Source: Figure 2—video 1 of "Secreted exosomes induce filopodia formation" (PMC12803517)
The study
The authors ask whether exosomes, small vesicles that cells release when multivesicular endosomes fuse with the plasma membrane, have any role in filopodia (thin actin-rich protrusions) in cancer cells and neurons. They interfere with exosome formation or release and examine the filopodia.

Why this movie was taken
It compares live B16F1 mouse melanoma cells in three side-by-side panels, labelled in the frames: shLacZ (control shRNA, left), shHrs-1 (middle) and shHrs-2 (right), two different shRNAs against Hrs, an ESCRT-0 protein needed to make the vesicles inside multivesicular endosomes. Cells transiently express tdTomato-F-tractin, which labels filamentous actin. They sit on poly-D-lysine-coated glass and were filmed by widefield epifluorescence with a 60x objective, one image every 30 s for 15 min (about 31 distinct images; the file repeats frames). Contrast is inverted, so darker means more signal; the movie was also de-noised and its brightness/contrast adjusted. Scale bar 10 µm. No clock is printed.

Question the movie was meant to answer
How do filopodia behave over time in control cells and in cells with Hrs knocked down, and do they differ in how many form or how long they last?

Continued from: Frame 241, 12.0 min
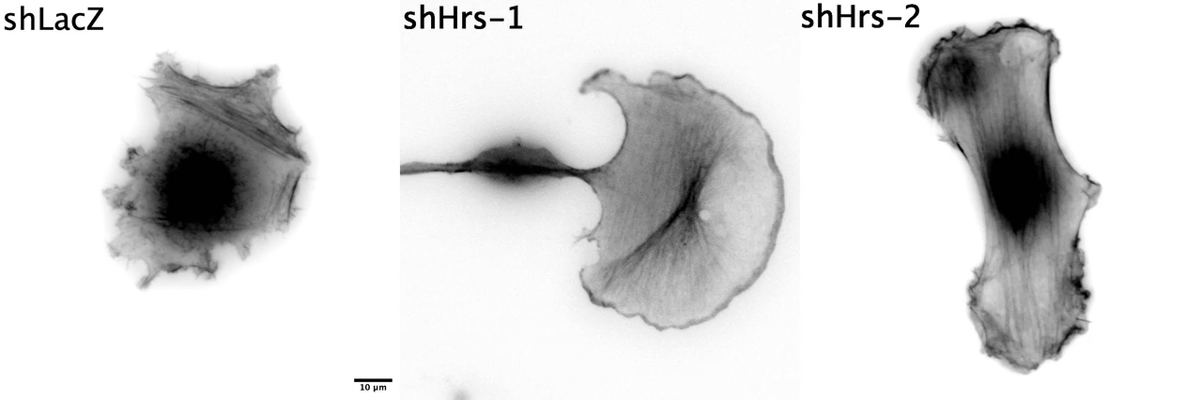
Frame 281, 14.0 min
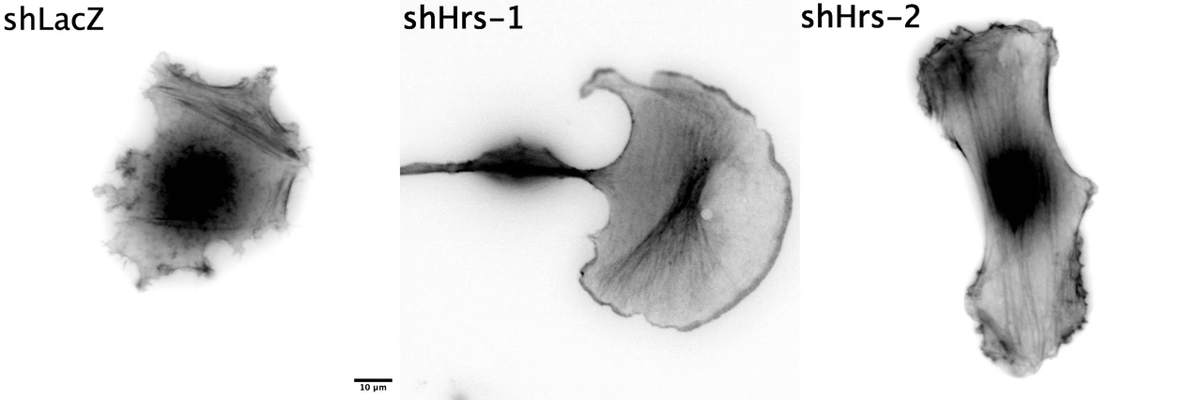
The shHrs-1 cell is spreading its contractile actin array while absorbing leftover rear protrusions. Its converging fibres fan into a broader band of parallel strands, but their total signal relative to the lamella changes little, so the actin gathered earlier is probably being rearranged rather than much increased. In the rear notch below the neck, the fine branched strands shorten by 12.5 min and are reduced to a short point by 13.0 min, leaving a dense, crumpled edge that then thins. This fits release and reabsorption of retraction fibres. The front gains about 1.7 µm beyond the field shift, with no long spikes, but from 13.5 min a notch with no rim actin splits the upper part of the leading edge, so protrusion has failed locally there.

The shHrs-2 cell folds its pale side lobe, and the spike on its lower flank is lost into a dense ruffled edge by 12.5 min, so it lasted about a minute or less.

The control cell pushes ragged lobes about 2 µm out from its rough side. A spike beside its side corner stands from 12.5 to 14.0 min, while the hair-like one on its upper margin fades after about 13.5 min, some 7 min after it appeared. Its margin remains the spikiest.

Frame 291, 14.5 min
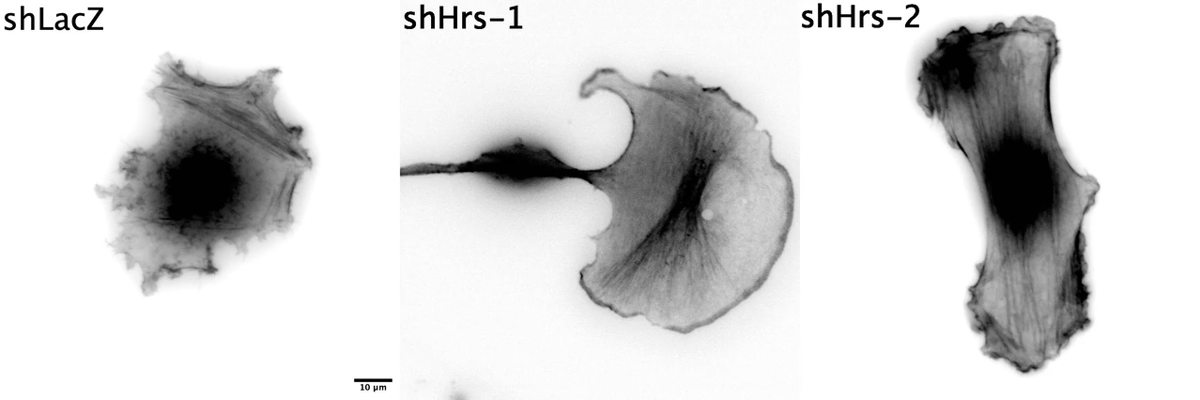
The shHrs-2 cell is starting another ruffle cycle at its side corner. The small folded point opens into a rounded lobe within 30 s, probably as new branched actin pushes membrane out. One or two faint, hair-like spikes stand on the lobe's upper edge. They could be short filopodia or ribs of the folding sheet, and one frame cannot give their lifetime. Meanwhile, the smooth veil at its upper corner crumples into a narrower edge, so extension and collapse are locally controlled rather than synchronised across the cell. The stress fibres and concave sides hold; the larger dark centre and upper patch again look optical.

The shHrs-1 cell advances its spike-free front by about 1 µm, while the notch in the upper leading edge deepens and the margin behind it folds into a short, dense ruffle. Protrusion and collapse thus sit side by side in one lamellipodium. Its converging fibres show no clear further thickening.

The control cell reshapes its ragged lobes and keeps short points along its lower margin, though the spike beside its side corner is gone. It is still the spikiest of the three, which fits reduced filopodia formation after Hrs loss, but one cell per condition cannot separate formation from lifetime or cell shape.

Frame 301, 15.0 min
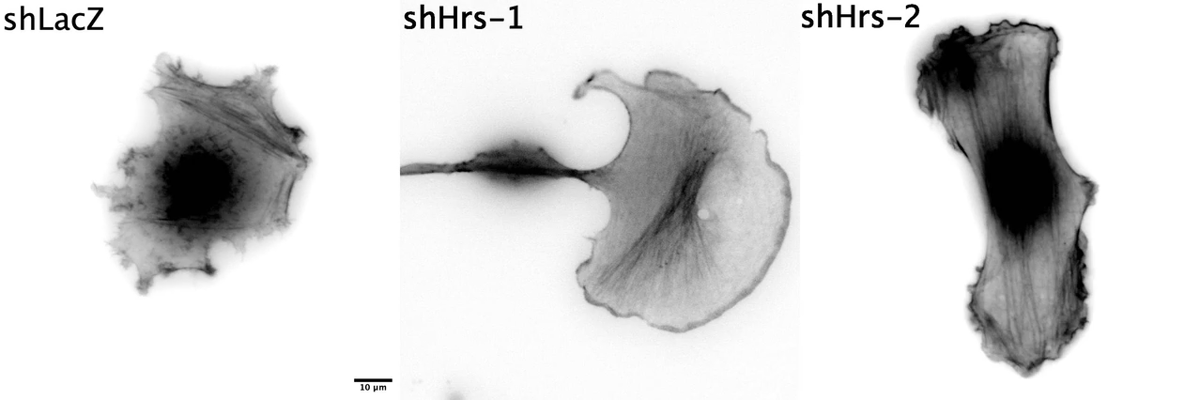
The shHrs-1 cell ends the movie still remodelling its rear and side margins while its front stays spike-free and pauses. The dense, crumpled edge at its lower rear corner relaxes into a paler, rounded lobe, and the dense fold on its upper margin gives way to a smooth lobe, probably as branched actin spreads folded membrane. The notch in its upper leading edge stays open. Below the neck, a thin spike about 3 µm long stands where the old rear strands shrank back, so it is more likely a retraction fibre than a new filopodium. The converging fibres look paler, but so does the whole cell, and relative to the lamella they lose little actin, so the array is still intact.

The shHrs-2 cell folds its side lobe back into a compact ruffle, completing another cycle, while its stress fibres hold.

The control cell keeps renewing short points around its ragged margin. These three cells are consistent with fewer filopodia after Hrs loss, but whether formation or lifetime changes needs counts across many cells, and rescue would be needed to implicate exosomes.

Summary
Melanoma cells extend their edges by assembling actin: branched networks drive sheets, while bundled filaments form filopodia. Hrs acts on endosomes, so its effect on either would be indirect. The control cell kept a ragged, spiky margin throughout, holding some spikes for minutes and renewing others, while its lower extension shortened by about 8 µm by 8 min. The shHrs-1 cell migrated: its front and cell body each advanced about 12 µm relative to an interior clear spot that kept its place against debris outside the cell. That is about 0.8 µm/min, fastest (about 1.5 µm/min) from 5.5 to 8 min; image-to-image field shifts of up to 1.5 µm only blur single steps. Wild-type B16-F1 cells average about 1.4 µm/min on laminin [PMC7239657]. Its dense, ribbed rim thinned by 3.5 min, puncta came and went, fibres gathered beside the spot until about 12 min, and a notch split its upper front from 13.5 min. The shHrs-2 cell repeatedly opened and folded its side ruffle, while its stress fibres and concave sides held. Hrs depletion therefore left sheet protrusion active.

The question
The movie answers this partly. The control cell bears more fine marginal projections than either knockdown cell throughout, which is consistent with fewer filopodia after Hrs loss. Some could be followed. In the control, one side-corner spike stood for about 3 min from the start, another from 12.5 to 14.0 min, and an upper-margin spike probably for about 7 min (from 6.0 min). In shHrs-2, short rods or spikes on the lower flank lasted about 1.5 min (4.0–5.5 and 7.5–9.0 min) or a minute or less (9.5 and 12.0 min), most barely projecting from a veil. This hints at shorter lifetimes too, but these are a few conspicuous examples, and long-lived straight spikes may be retraction fibres. With one cell per condition and very different shapes, formation and lifetime cannot be separated, exosomes are not shown, and F-tractin itself can bundle actin at high expression [PMC11809415].

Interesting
1. In shHrs-1, actin fibres converge beside a clear spot that stays still as the cell advances. It may be an obstacle or a hole pinned to the substrate, organising contractile bundles; the arc forms where a chain of puncta had stood. The convergence is clear, its cause a guess. Imaging membrane, myosin II and paxillin, then inhibiting myosin, would test this.

2. The shHrs-1 cell advances faster after losing its dense, ribbed rim: about 1 µm in the first 3.5 min, but nearly 4 µm from 5.5 to 8 min. Microspike bundles may be dispensable for this migration, though focus may contribute to the fading. I am moderately sure. Fascin and Arp2/3 imaging with TIRF, in control and Hrs-depleted cells, would test it.

3. The shHrs-2 side ruffle refolds every one to three minutes, suggesting poor adhesion of new sheets. The cycling is well supported, a link to Hrs is not. Kymographs across many cells, integrin staining, laminin coating and Hrs re-expression would distinguish substrate from knockdown effects.

